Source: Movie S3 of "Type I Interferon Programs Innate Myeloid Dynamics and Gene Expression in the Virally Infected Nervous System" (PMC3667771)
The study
The authors infect mice in the brain with lymphocytic choriomeningitis virus (LCMV Armstrong), which does not itself kill the cells it infects. They use OT-I mice, which cannot mount a T cell response to this virus, so that innate responses can be studied alone. They combine gene expression arrays with two-photon imaging of living, anaesthetised mice through a thinned skull.

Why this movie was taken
It is part of the description of innate myeloid cells and blood vessels in the brain at different times after infection. OT-I CX3CR1-GFP+/- mice; green is GFP in myeloid cells (microglia, meningeal macrophages, circulating monocytes); red is quantum dots injected into the blood, marking vessels. Four panels: Naive (top left; the caption says mock-infected), D15 (top right), D60 (bottom left) and D145 (bottom right) after infection; the text calls the last one day 140. Each is a 3D maximal projection of a 50 µm stack, one frame per minute, clock 0:00 to 0:51 (h:min). Scale bar 25 µm.

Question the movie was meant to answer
How do GFP+ cells in and around brain blood vessels behave in each condition, and does this differ between them?

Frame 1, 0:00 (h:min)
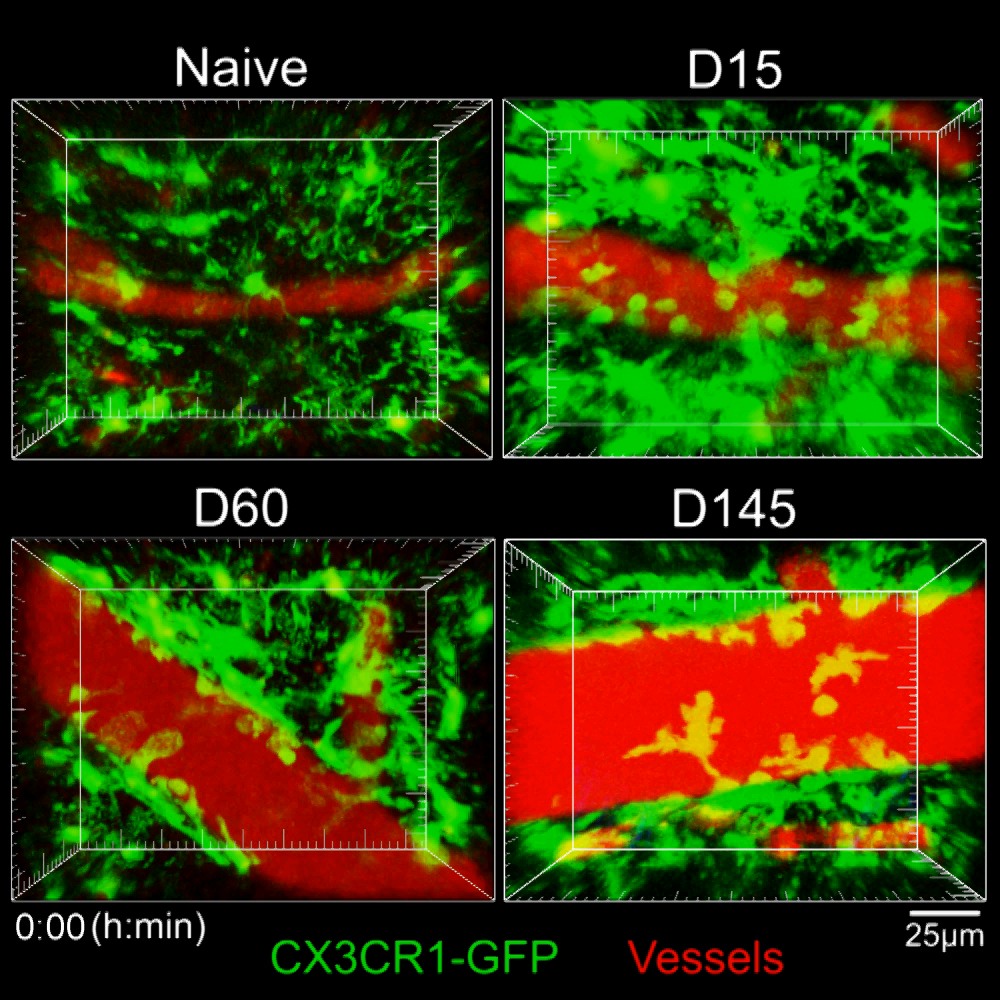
The brain's myeloid cells and blood vessels meet here at the vessel wall. CX3CR1-GFP marks microglia in the tissue, macrophages in the meninges and around vessels, and monocytes in blood, while quantum dots fill the plasma and outline the lumen. In healthy brain, microglia hold their place and survey with fine processes, and monocytes mostly flow past or briefly crawl along endothelium. OT-I mice cannot mount an antiviral T cell response, so LCMV probably persists, and the movie tests how innate cells alone behave over months of infection.

In the naive brain, the GFP+ cells are slender and finely branched, with only a few on the vessel. By D15 the surrounding cells are brighter and bulkier, suggesting activation, and many compact, round cells about 7 µm across dot the vessel, probably monocytes held on inflamed endothelium. At D60 and D145, elongated GFP+ cells line the vessel edges like a sheath, and larger, irregular or branched cells overlie the lumen, more macrophage-like than the D15 cells. The projection cannot tell whether these lie inside the vessel or on its outer wall, and the vessels differ in calibre, so cell counts are not directly comparable. Motion should help separate adherent, crawling and resident cells.

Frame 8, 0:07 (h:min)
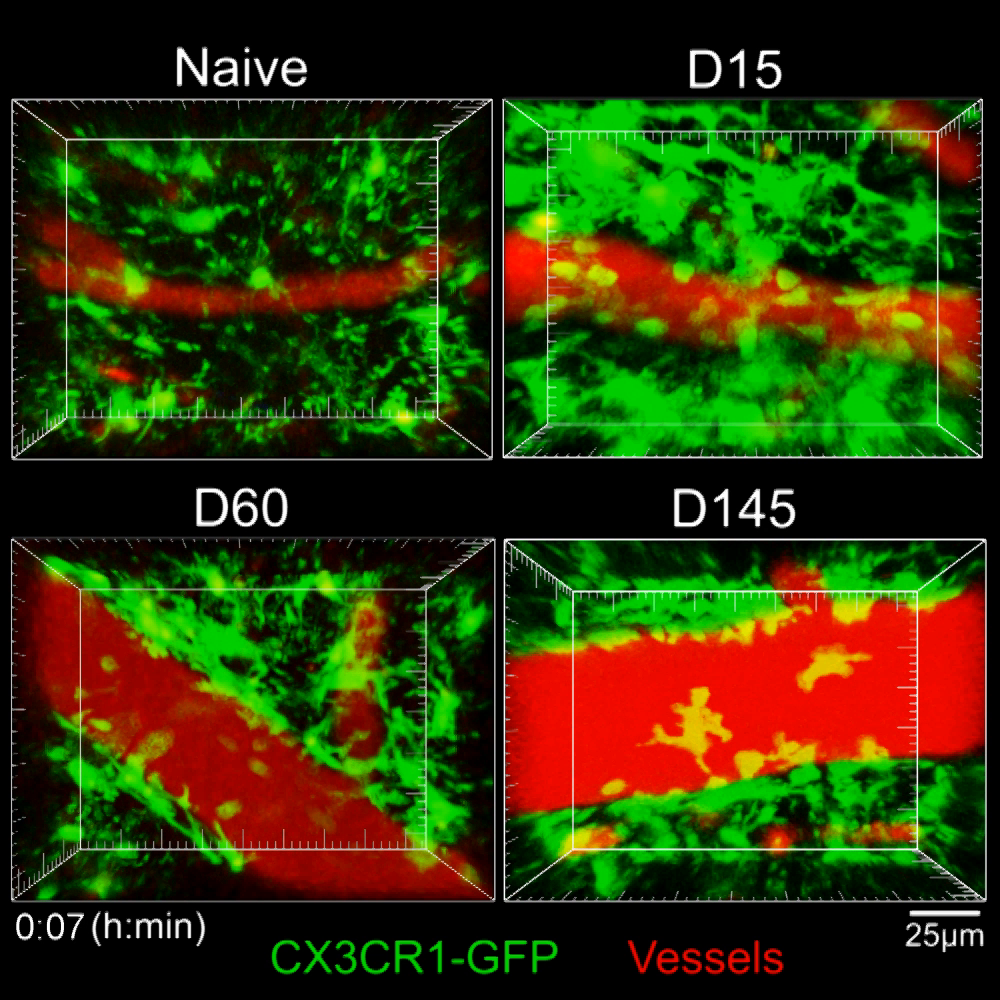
Monocytes crawl along the vessel lining in the infected brains while the cells around them stay put. This refines my earlier word "held": most of the compact D15 cells are adherent but moving. One that can be followed late in the interval advances about 6 µm per minute along the vessel. Another leaves the main vessel at 0:02–0:03 and descends the dim side branch at roughly 10 µm per minute, elongating as it goes; it keeps to the branch's course, so it is probably inside the branch rather than in tissue. Free-flowing cells would cross this field within a second, so these cells must be gripping the endothelium, probably through LFA-1, whose blockade detaches patrolling monocytes in other healthy vessels (PMC5742122).

At D145, a round cell leaves its place beside a branched cell and travels about 7 µm per minute, exiting by 0:06, while a second compact cell enters along one wall at 0:05–0:06. The branched cells stay anchored and only reshape their arms, which supports two populations: mobile monocytes and resident macrophage-like cells. At D60, one compact cell separates from a wall and another enters the field; both creep over the lumen at about 3–4 µm per minute. Naive wall-associated cells hold position, with no clear crawler.

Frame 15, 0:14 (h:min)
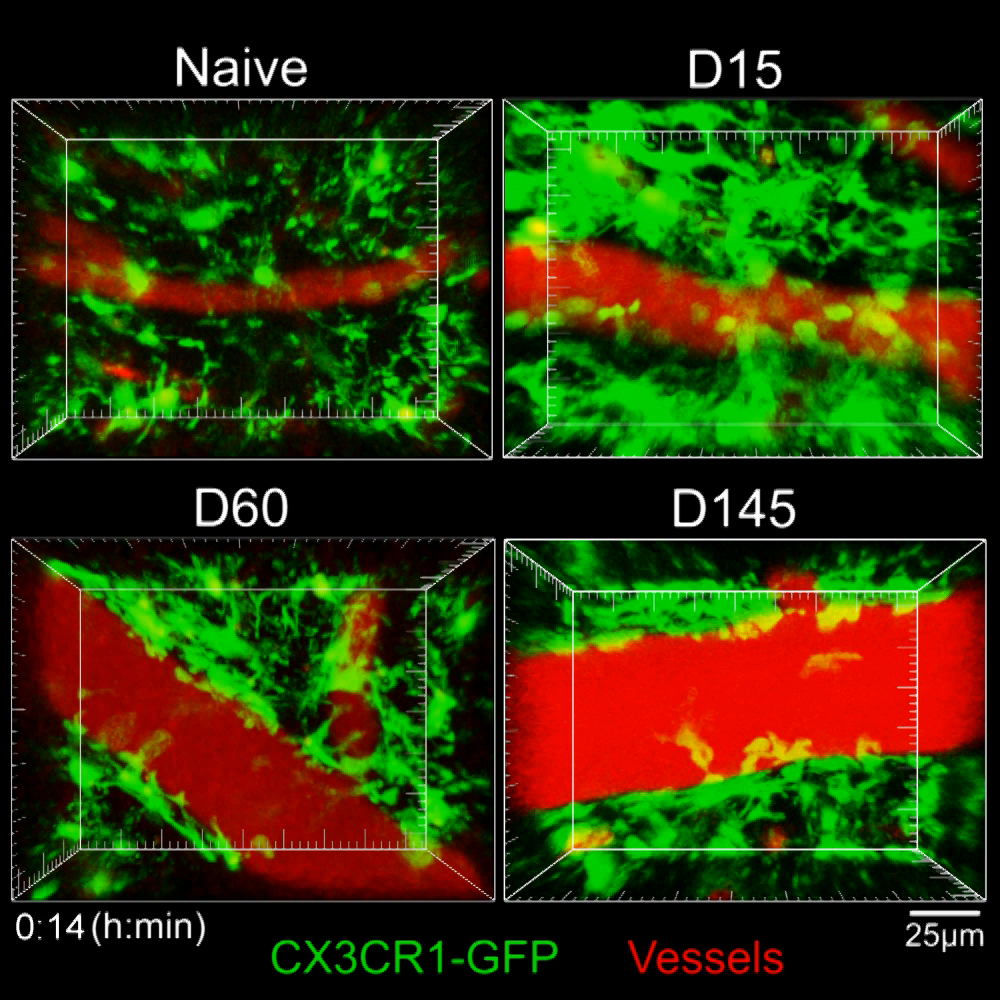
At D15, monocytes keep crawling, and they cross the vessel as well as follow it. One advances from one wall across the lumen at about 6 µm per minute, stretching as it goes. Another crosses toward the opposite wall, becomes lobed, then slows. A third climbs the side branch toward the main vessel from 0:07 to 0:11 at about 6–7 µm per minute, perhaps the cell that went down it turning back. Traffic both ways in one branch argues against passive rolling, so the cells are probably steering.

The naive vessel carries a crawler too: a compact cell comes in from its far segment by 0:12 and advances about 6 µm per minute to 0:14. Monocytes also crawl inside resting brain venules in other naive CX3CR1-GFP mice (PMC7062284), so infection probably increases a normal behaviour.

At D60, two compact cells keep creeping at about 3–4 µm per minute, one ending against a wall and one near the edge of the field. At D145, the second compact cell covers about 50 µm along the wall at 8 µm per minute and reaches the foot of an anchored branched cell by 0:12. Both branched cells fade together from about 0:09 while small vessels below also vanish, so focal drift is likelier than retraction or departure.

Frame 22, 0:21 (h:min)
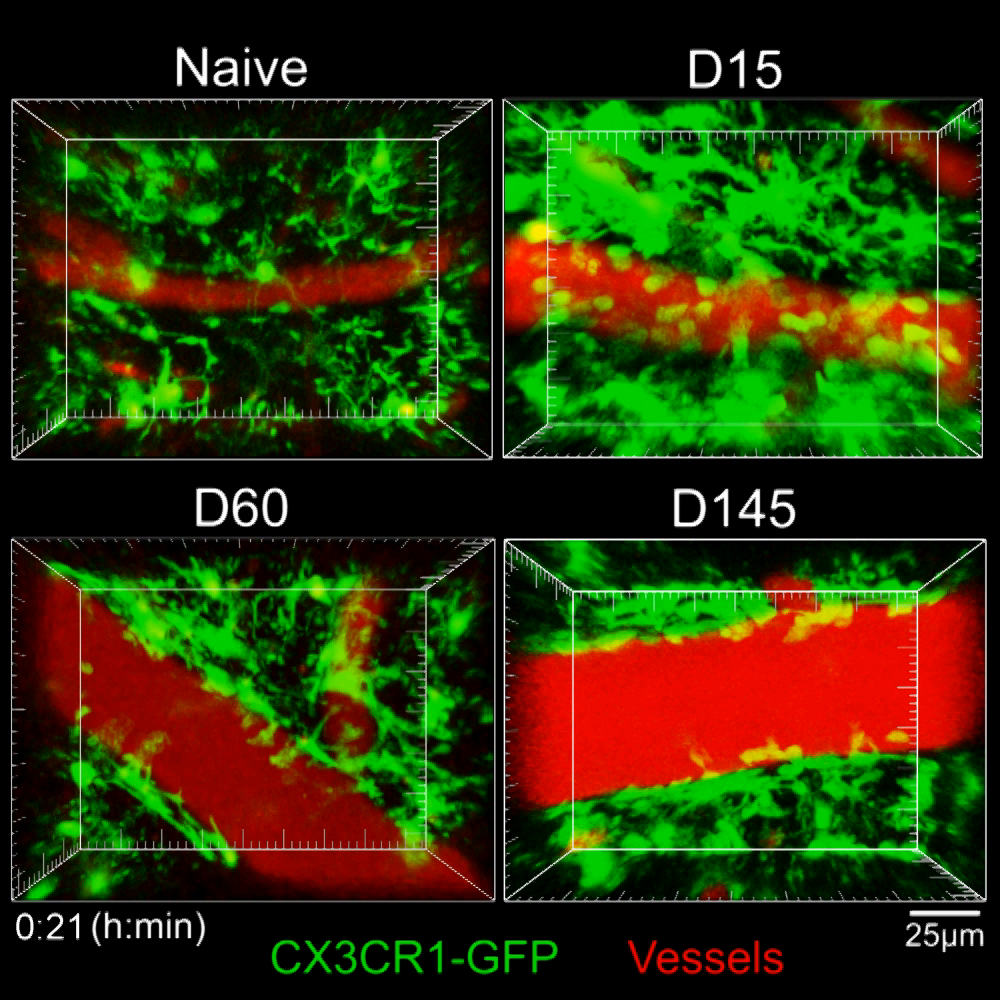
At D15, the endothelium regains monocytes where it had become sparse. By 0:18 the sparsely occupied half of this vessel holds nearly twice as many compact cells as at 0:14, about the number it carried at the start, and they remain numerous at 0:21. One appears to follow the wall at about 5 µm per minute, so the newcomers probably crawl in from neighbouring segments or attach from blood, although slight focal drift may expose some. A forked GFP+ cell appears along the dim side branch at 0:16 and moves about 5 µm per minute toward the main vessel by 0:21, not away from it, so it gives no evidence of extravasation; it is probably crawling in or along the branch.

In the naive vessel, the compact cell can be followed every minute along the wall at about 5 µm per minute, passing beneath an anchored wall cell's process. Patrolling therefore goes on without infection.

At D60, a compact cell settles near one wall by 0:18–0:19 and barely moves, while wall-anchored cells push lobes over the lumen. At D145, a compact cell crawls along one wall at about 7 µm per minute from 0:17, in the same direction as the earlier crawler and possibly the same cell emerging from among the wall cells. The cells over the lumen fade further, still compatible with drift.

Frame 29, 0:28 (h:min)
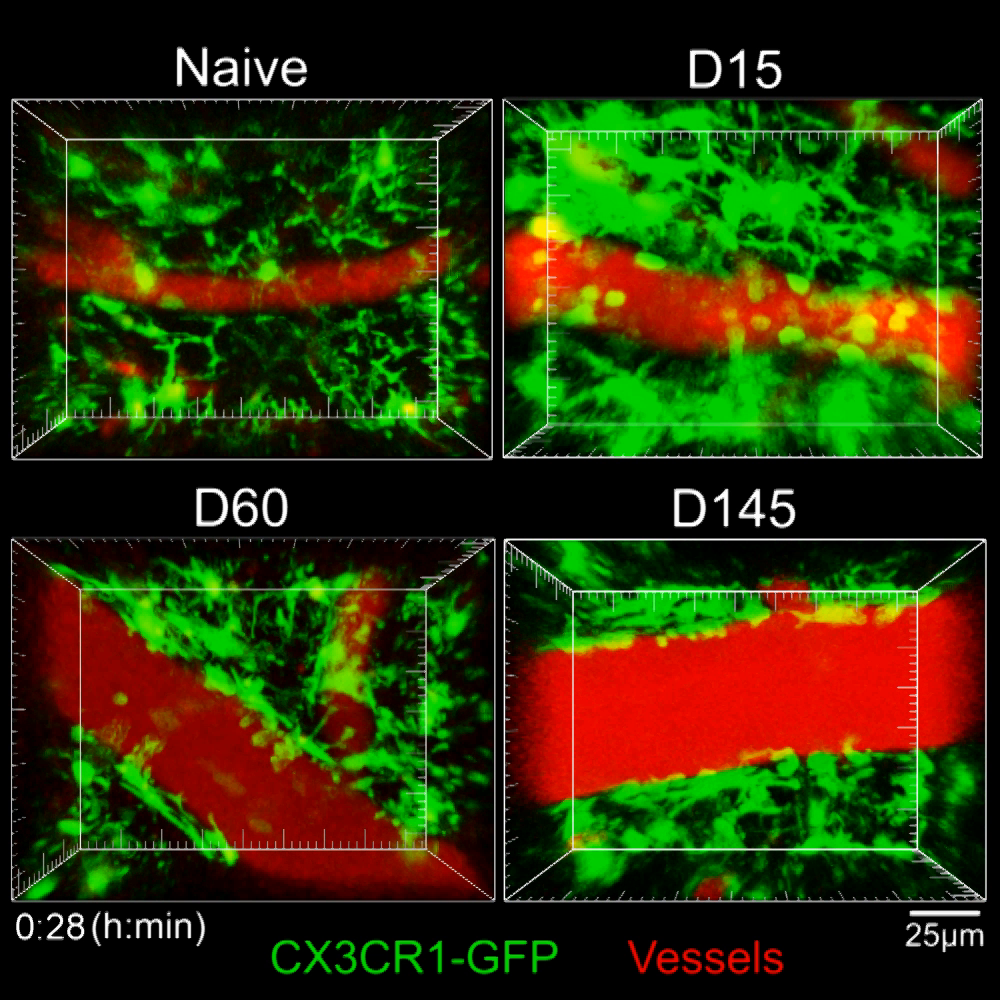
At D15, monocytes patrol between connected vessels. One compact cell climbs the dim side branch at about 7 µm per minute from 0:21 and reaches the main vessel by about 0:25–0:26. Staying on the branch's course at a crawl, it is probably inside the branch, which fits the same reading of the forked cell before it. From 0:24 to 0:28 a flattened, elongated cell hugs the opposite wall, moving at about 7–8 µm per minute.

The sparser half of the vessel loses roughly half its compact cells between 0:21 and 0:28, while the other half gains several and the total barely changes. The adherent population is therefore probably shifting along the vessel more than detaching, though overlapping cells and focal drift make the counts rough.

The naive crawler keeps going along the wall and has covered about 85 µm since 0:12, at about 5 µm per minute, while the two prominent wall cells stay anchored.

At D60, a compact cell moves out over the lumen by 0:23, stops, then creeps back slowly. Faint, elongated profiles appear over the lumen only at 0:28, probably cells passing in the blood. At D145, a compact cell comes off one wall at 0:24–0:25 and fades by 0:26, while the lobes over the lumen shrink along both walls, again favouring drift.

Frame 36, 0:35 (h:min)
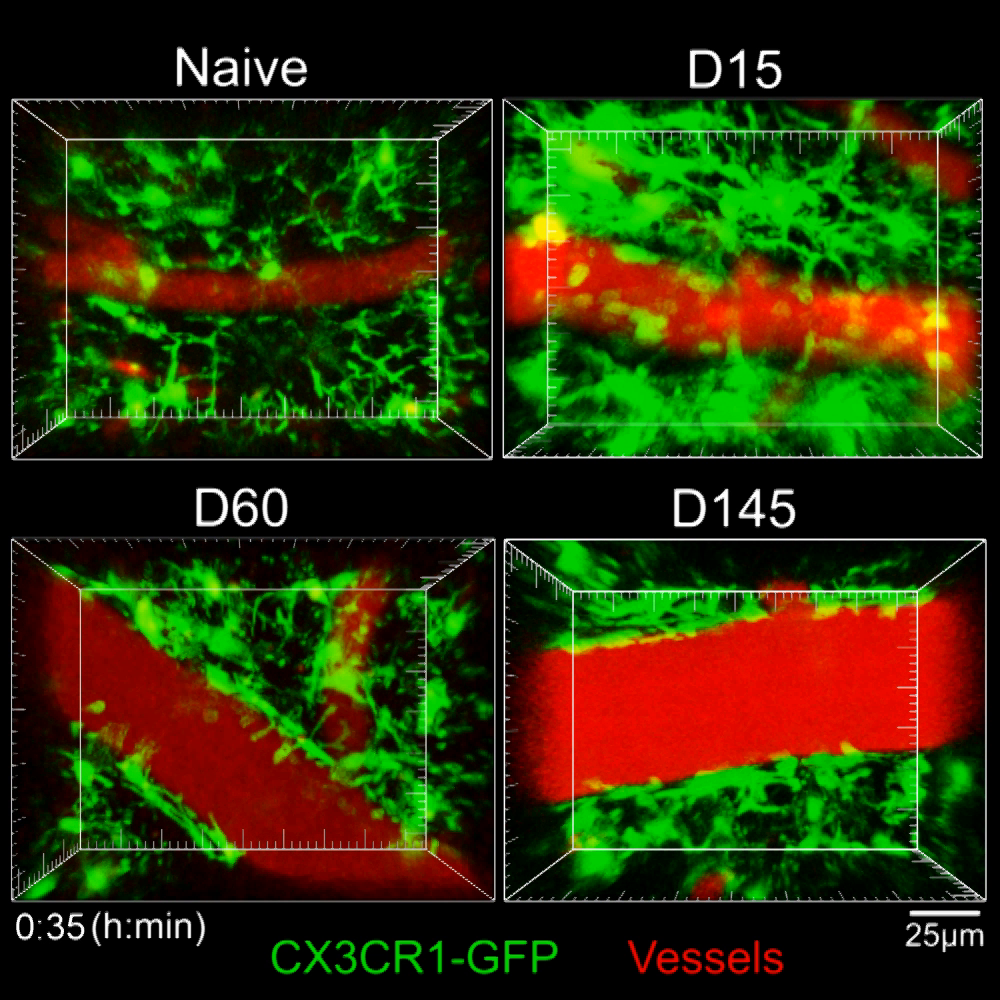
At D15, monocytes spread back along the endothelium: the sparser half of the vessel goes from a few compact cells at 0:28 to roughly twice as many by 0:35, while the crowded half loses a similar number. That exchange supports cells shuttling along one vessel, with drift still a possible contributor. At the crowded end, several bright cells press together around 0:29–0:30, then spread apart; one reaches the far end at about 6 µm per minute. On one wall, the flattened cell keeps moving one way to about 0:30, and another, or the same one turned back, goes the opposite way at 0:33–0:35. Blood flow could not easily drive both directions, so the cells probably steer themselves. Such brief crowding need not mean stable clusters.

At D60, the compact cell creeps about 9 µm back toward the wall at only 1–2 µm per minute, while wall cells keep slender lobes over the lumen. The faint profiles of 0:28 are gone at 0:29, as expected for cells passing in blood. By 0:34–0:35 a new, dim compact cell moves out over the lumen. The naive crawler is no longer distinct once it reaches a bulky anchored cell, and both wall cells stay put. At D145 the lumen looks bare, with cells lining both walls.

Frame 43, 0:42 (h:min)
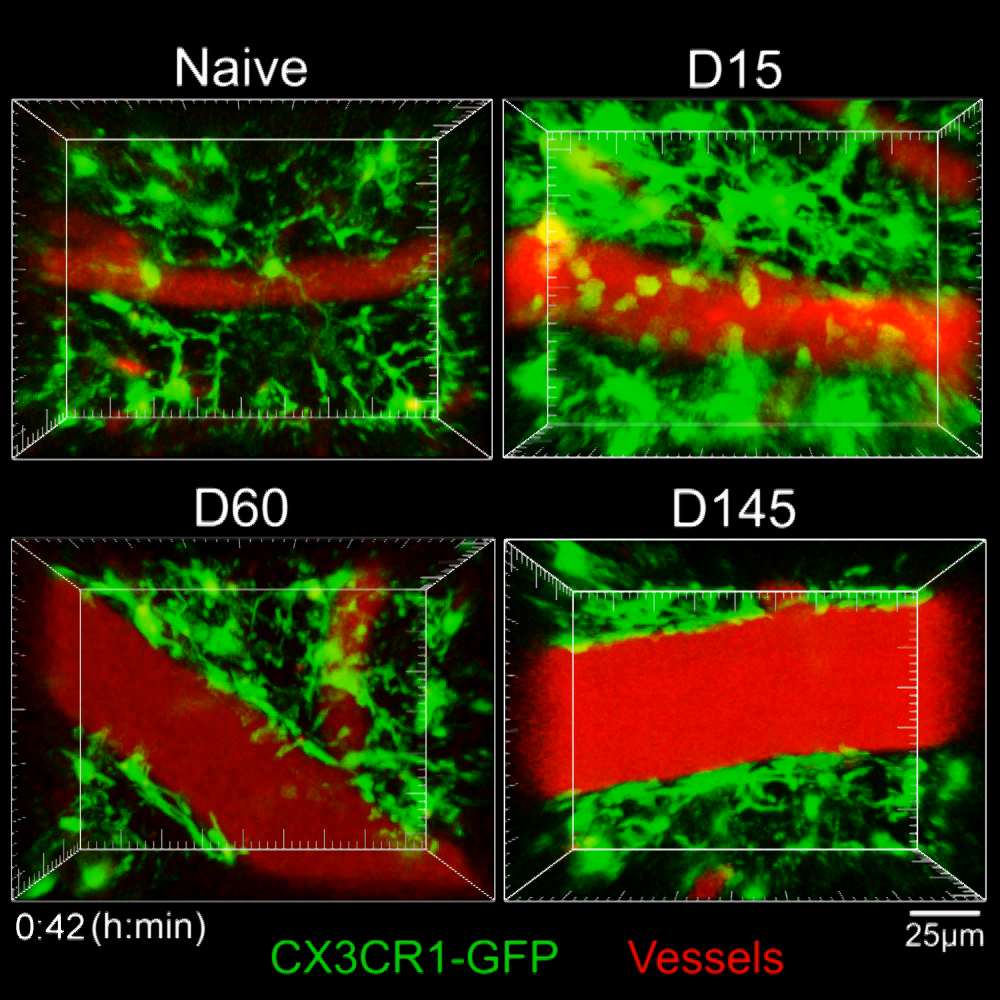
At D15, monocytes redistribute over the endothelium. The end that held tightly packed bright cells has thinned by 0:42, while the other half carries many well-separated cells. A flattened cell on one wall can be followed, with some risk of confusion with its neighbours, for about 45 µm at a steady 8 µm per minute. Along the opposite wall, cells appear to travel the other way at a similar speed between 0:36 and 0:40. Opposing movements at the same time in one vessel strengthen the case for active crawling rather than drag by flow.

Patrol also continues at D60. A dim compact cell crosses the lumen from 0:34 to about 0:41 at about 6–7 µm per minute, and from 0:39 another starts across in the opposite direction at about 4–5 µm per minute. The cell near the wall fades and the lobes shrink while the sheath persists, so drift may be hiding part of this traffic. At D145, a compact cell appears on one wall around 0:37–0:38 and is gone by 0:42, perhaps a brief monocyte visit.

In naive brain, a compact cell slides past a bulky anchored cell from 0:36, stretches and leaves the field by about 0:41; another appears on the wall further along at 0:41–0:42. The anchored cell whose fine processes cross the vessel is probably a resident.

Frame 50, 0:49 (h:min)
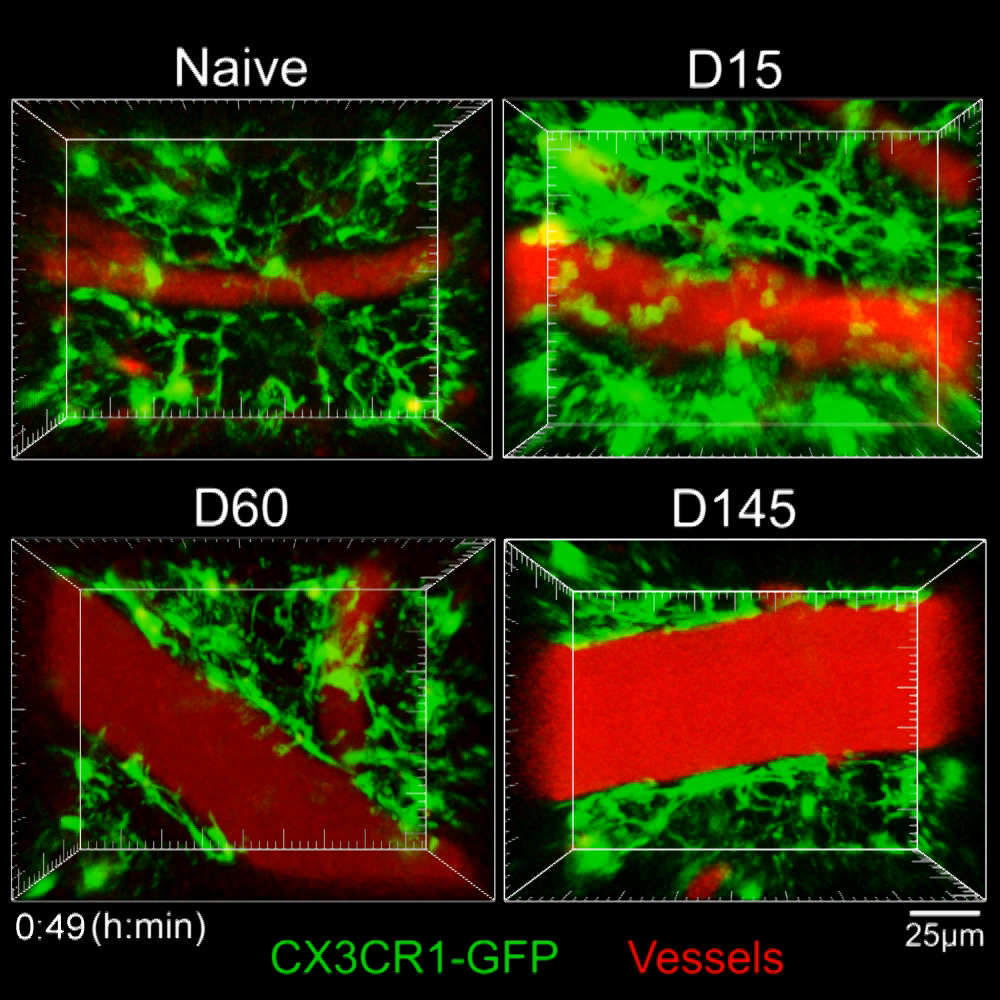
At D15, adherent monocytes are meeting and pressing together as they crawl, so crowding now appears in the half of the vessel that was sparse before. One round cell advances along the lumen at a steady 6 µm per minute from 0:46 to 0:49, while an elongated neighbour stretches obliquely across the vessel at 0:42–0:44 with little net progress. Another turns into the side branch and descends it at about 6 µm per minute to 0:45. Touching groups of two to four cells are present from 0:43–0:44 and still at 0:49, including one against the wall. Their members change within minutes, so they are probably encounters at shared adhesive patches rather than lasting aggregates, though projection can make cells at different depths seem to touch. A compact cell also passes along a neighbouring vessel at about 0:45–0:48, so this traffic extends beyond one vessel.

In the naive vessel, a compact cell creeps along one wall, seems to cross the vessel while faint at 0:45–0:48, and by 0:49 sits on the opposite wall, so single cells search both sides of a healthy vessel too. The prominent wall cells stay anchored.

At D60, the dim cell crossing the lumen fades by about 0:45; afterwards the D60 lumen, like the D145 one, is nearly bare beside persistent wall cells. Crawling cells are most numerous at D15; drift limits claims about their disappearance later.

